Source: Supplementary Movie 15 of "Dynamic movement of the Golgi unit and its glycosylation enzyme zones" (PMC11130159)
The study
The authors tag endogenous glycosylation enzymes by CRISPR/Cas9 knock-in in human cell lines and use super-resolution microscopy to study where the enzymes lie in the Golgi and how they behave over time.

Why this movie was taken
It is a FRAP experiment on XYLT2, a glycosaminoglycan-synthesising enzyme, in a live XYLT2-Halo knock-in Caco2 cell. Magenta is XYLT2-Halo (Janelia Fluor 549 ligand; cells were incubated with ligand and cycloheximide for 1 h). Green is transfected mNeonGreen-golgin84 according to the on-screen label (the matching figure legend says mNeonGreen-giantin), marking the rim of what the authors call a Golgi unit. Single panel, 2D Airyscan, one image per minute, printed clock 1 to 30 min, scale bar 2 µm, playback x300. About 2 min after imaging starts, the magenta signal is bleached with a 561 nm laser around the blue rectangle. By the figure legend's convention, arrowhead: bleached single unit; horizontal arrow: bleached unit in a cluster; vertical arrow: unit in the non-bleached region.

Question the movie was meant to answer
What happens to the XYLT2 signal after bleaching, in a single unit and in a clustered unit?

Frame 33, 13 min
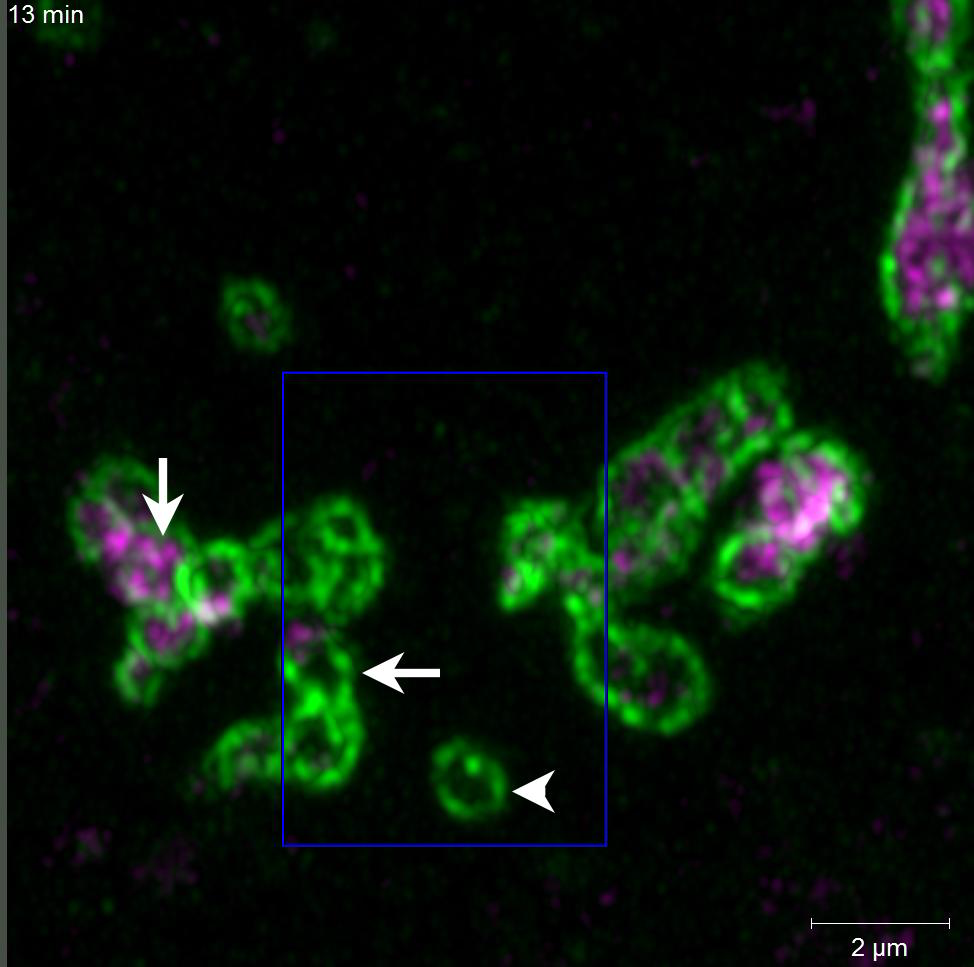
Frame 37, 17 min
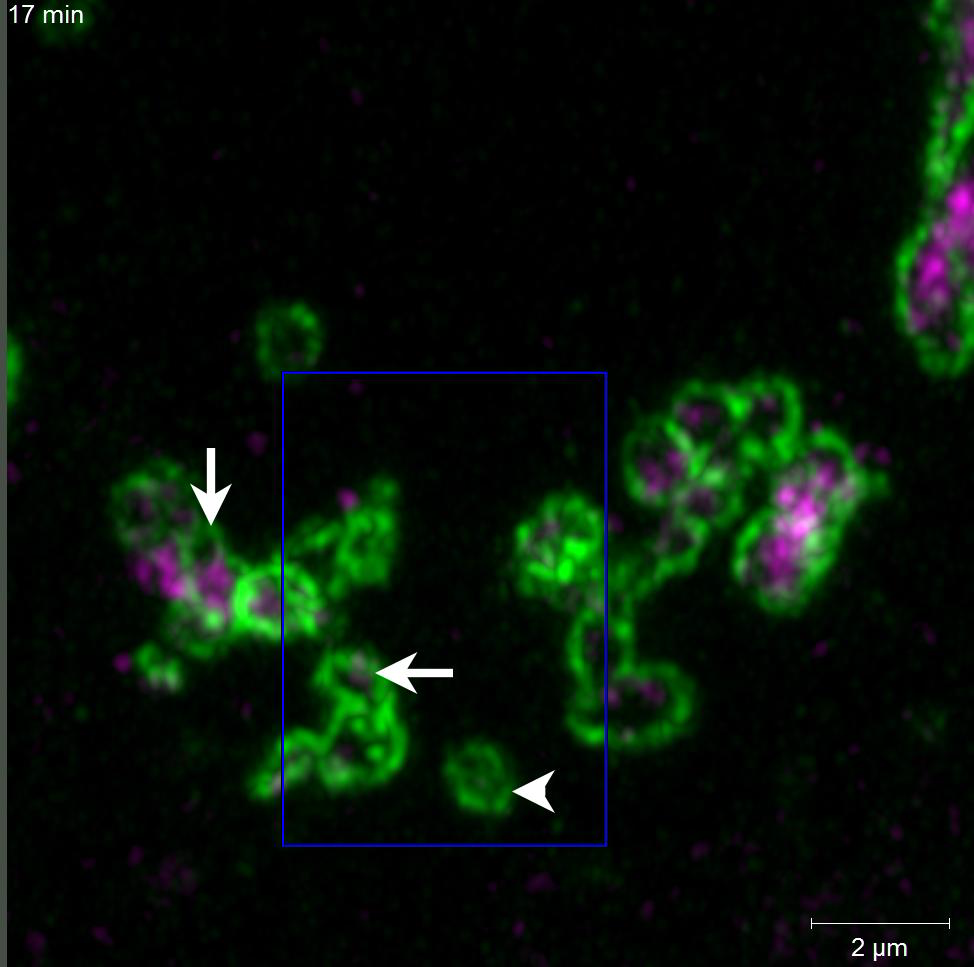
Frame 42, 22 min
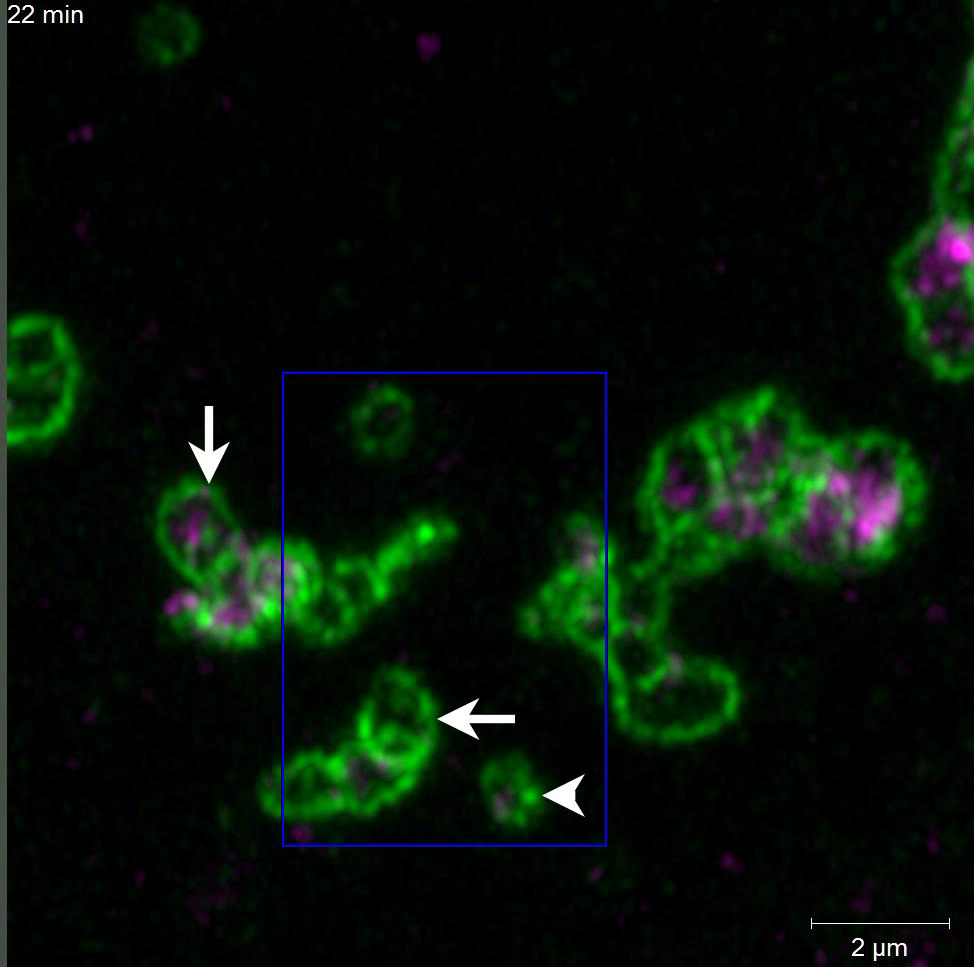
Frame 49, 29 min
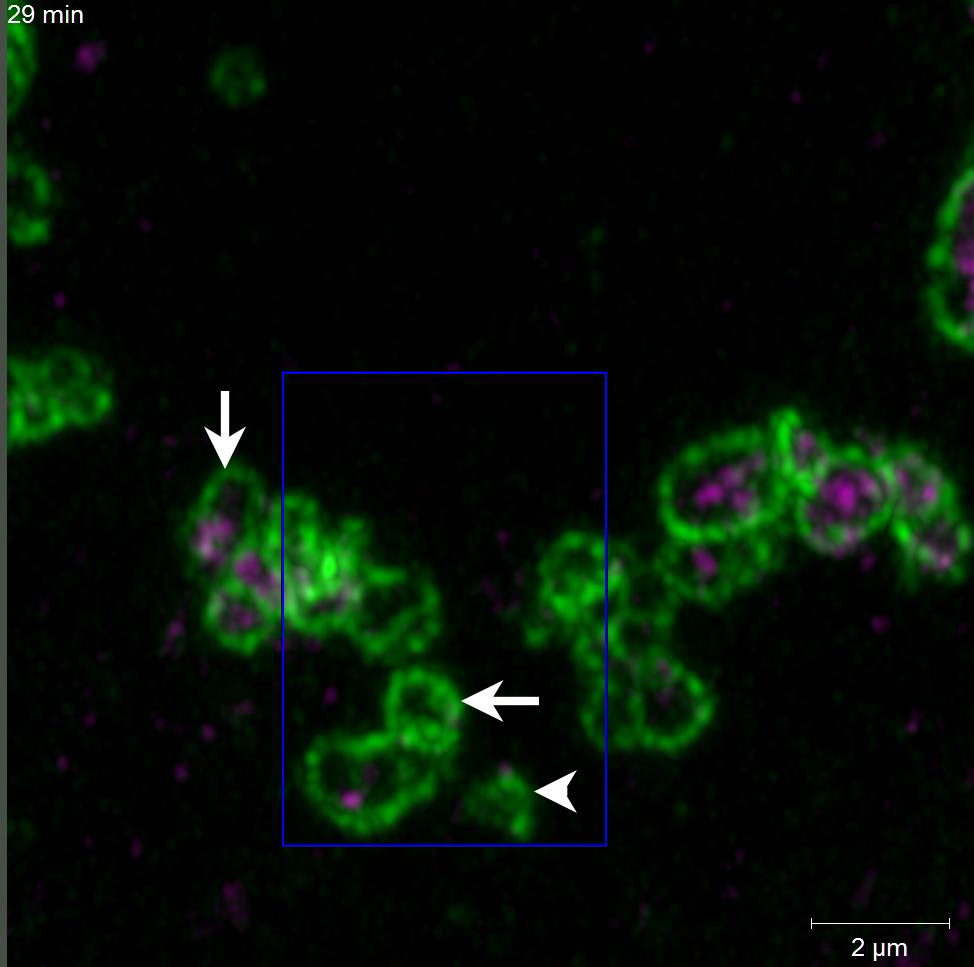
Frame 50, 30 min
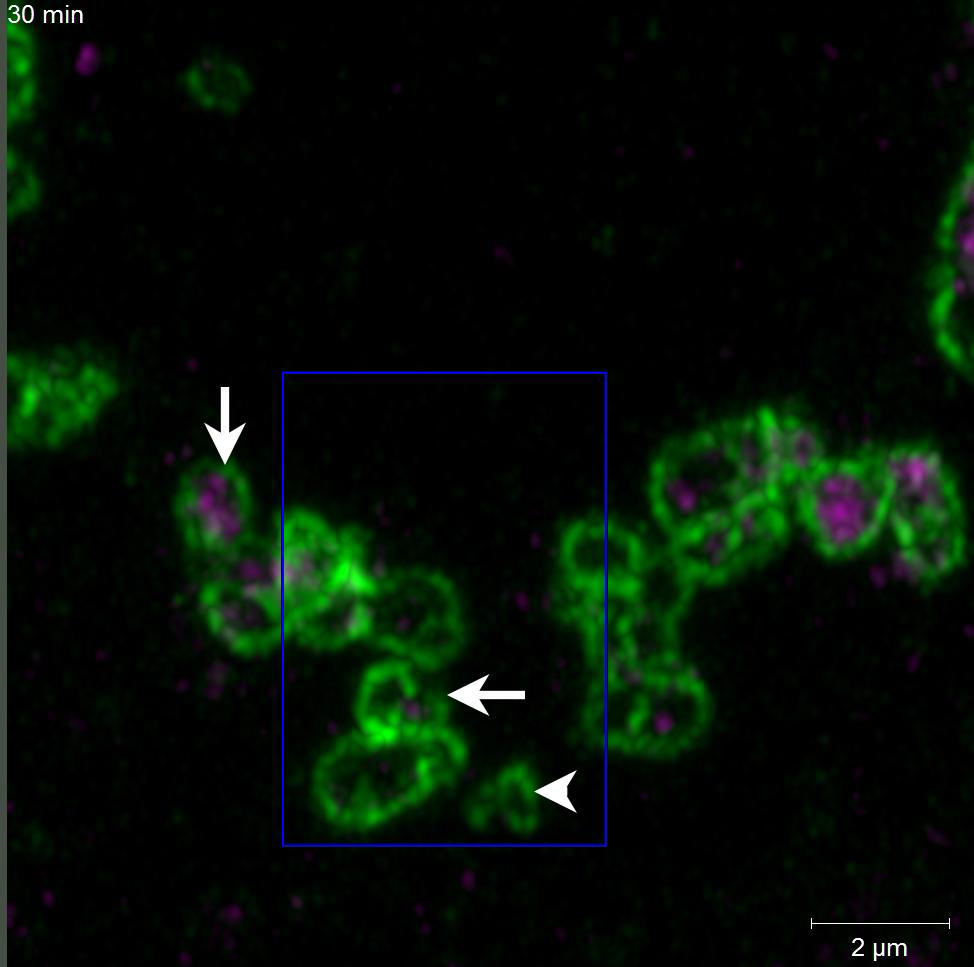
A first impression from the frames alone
A persistent XYLT2 step along a touching chain: rich cluster, intermediate ring, nearly empty large unit. From 13 min a golgin-positive ring bridges the left cluster and the large bleached unit. The ring repeatedly shows XYLT2 in its interior, yet the large unit beyond it stays nearly empty to 30 min, apart from tiny specks. If these membranes were continuous, a freely diffusing membrane enzyme should cross about a micrometre well within this time (established knowledge of membrane diffusion). The contact is therefore probably adhesion without continuity, or a diffusion barrier at the rim or neck. The step survives several changes of shape and contact, so it looks like a property of the unit boundary. A single plane cannot show whether the rims truly join.

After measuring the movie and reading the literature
A touching Golgi unit that barely refills
In one cell, one large bleached Golgi unit regained only about 4-23% of its XYLT2 enzyme during 17 minutes of apparent contact with an enzyme-rich neighbour, but whether the two were truly joined could not be tested.

What could not be tested comes first. The movie is one plane, one frame per minute, one cell, and no freely diffusing control probe was imaged. Whether the two units share a membrane is therefore unknown, and the cause of the poor refilling is inferred.

What is seen is a step in XYLT2 between one unbleached ring and one large bleached unit. From frame 33 golgin signal joins them, at least at optical resolution, and stays to the end. The large unit's signal was 93 before bleaching and about 2 afterwards. Corrected for dimming of the unbleached Golgi, it regains 10-23% in frames 34-36 and 4.5-15% later, ending near 7%, whichever of two references is used (a check gives both). The single isolated bleached unit reached 9-21% late in the movie, so apparent contact gave no clear lasting advantage.

Several measurements go against the first reading. The ring is not an intermediate: it was not emptied by the bleach and mostly keeps pace with its cluster. The unit is not sealed: its signal rises about four-fold as contact forms, and it exceeds a background null in 15 of 16 sampled frames after contact and in none of 7 before. My first outline also missed XYLT2 next to the ring and had understated recovery at frame 36. The boundary between ring and unit moves as they reshape. Of three other bleached cluster-associated units, two peaked at 45-58%, while the third peaked at 26%, close to this one. So the claim is limited to this unit, and it is not clearly exceptional.

The most likely account is apposition, or brief or narrow continuity, with small amounts entering as puncta. Contact out of plane, slow XYLT2 clusters, free carriers and fission all remain open. A specific rim barrier has no direct support.

The paper states that XYLT2 moves rapidly between touching units. Its Fig. 7b shows this unit only before it joins the ring, and Fig. 7c gives an average of five with wide error bars. Individual traces, in Supplementary Fig. 7, were not available. The nearest known result is a normal-looking ribbon with poor FRAP exchange in GRASP65-deficient cells. In Movie 14, GALNT6 shows a comparable step in the one unit measured, as the paper reports. What remains is a single counterexample, useful as a prompt for volume FRAP that scores each contact.

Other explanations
Probabilities overlap.
1. Contact only apparent, above or below one another (about 35%). For: one plane, no z. Against: the bridge persists in frames 33-50. Untested.
2. Continuous, but XYLT2 sits in clusters that cross a neck rarely (about 25%). For: puncta; the authors' own passage-size model. Against: the arrowed unit reaches 0.58 by frame 30.
3. Continuous, with entering XYLT2 removed by reshaping or fission (about 15%). For: the K/L boundary is redrawn, and a small XYLT2-containing piece sits next to K. One frame per minute cannot decide.
4. Puncta are free carriers and not lateral flow (about 30%, compatible with the best reading). For: the isolated unit also gains 0.09-0.21.
5. Specific barrier at the rim (about 5%). No direct evidence.
6. Clipping plus source photobleaching as the whole cause (under 10%). Decay-corrected, the step stays.
7. Focus loss or damage (under 5%). The golgin rim remains visible.

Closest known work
Nearest in kind: PMC4058077 (opened): GRASP65-deficient MEFs have a normal-looking ribbon but reduced cis-Golgi FRAP. Same: apparent contiguity with poor exchange. Differs: mutant cells, GPP130, no individual contacts.
- PMC11130159 (source, opened): the same movie; reports rapid average exchange on contact, and restricted GALNT6.
- PMC6732663 (opened): giantin knockdown speeds ManII-GFP FRAP 2.3-fold; giantin proposed to inhibit fusion of neighbouring stacks. Differs: bulk FRAP, HeLa.
- PMC9102599 (opened): model of a 'breathing' ribbon with linking and unlinking.
- PMC3787390 (opened): enzymes exchanged between separate Golgi by COPI-sized carriers; 24-34% recovery in 30 min. Similar in size to the small gain here.
- PMC6713163 (opened): review of stack linking.
Left as new: one XYLT2 example, in a knock-in cell without GRASP or giantin loss, of apparent contact with little refilling.

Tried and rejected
- Three-level gradient: rejected; the ring was unbleached and tracks the cluster.
- Sealed boundary: rejected; L exceeds the background null in 15 of 16 sampled frames after contact.
- General boundary property: not supported; other units reach 0.45 and 0.58.
- Narrow L outline for frames 36-40: replaced, as it missed XYLT2 next to K.
- Source dimming as the full cause: rejected with two decay references.
- No in-plane contact: not supported.
- Movie 10 as a repeat: unusable.

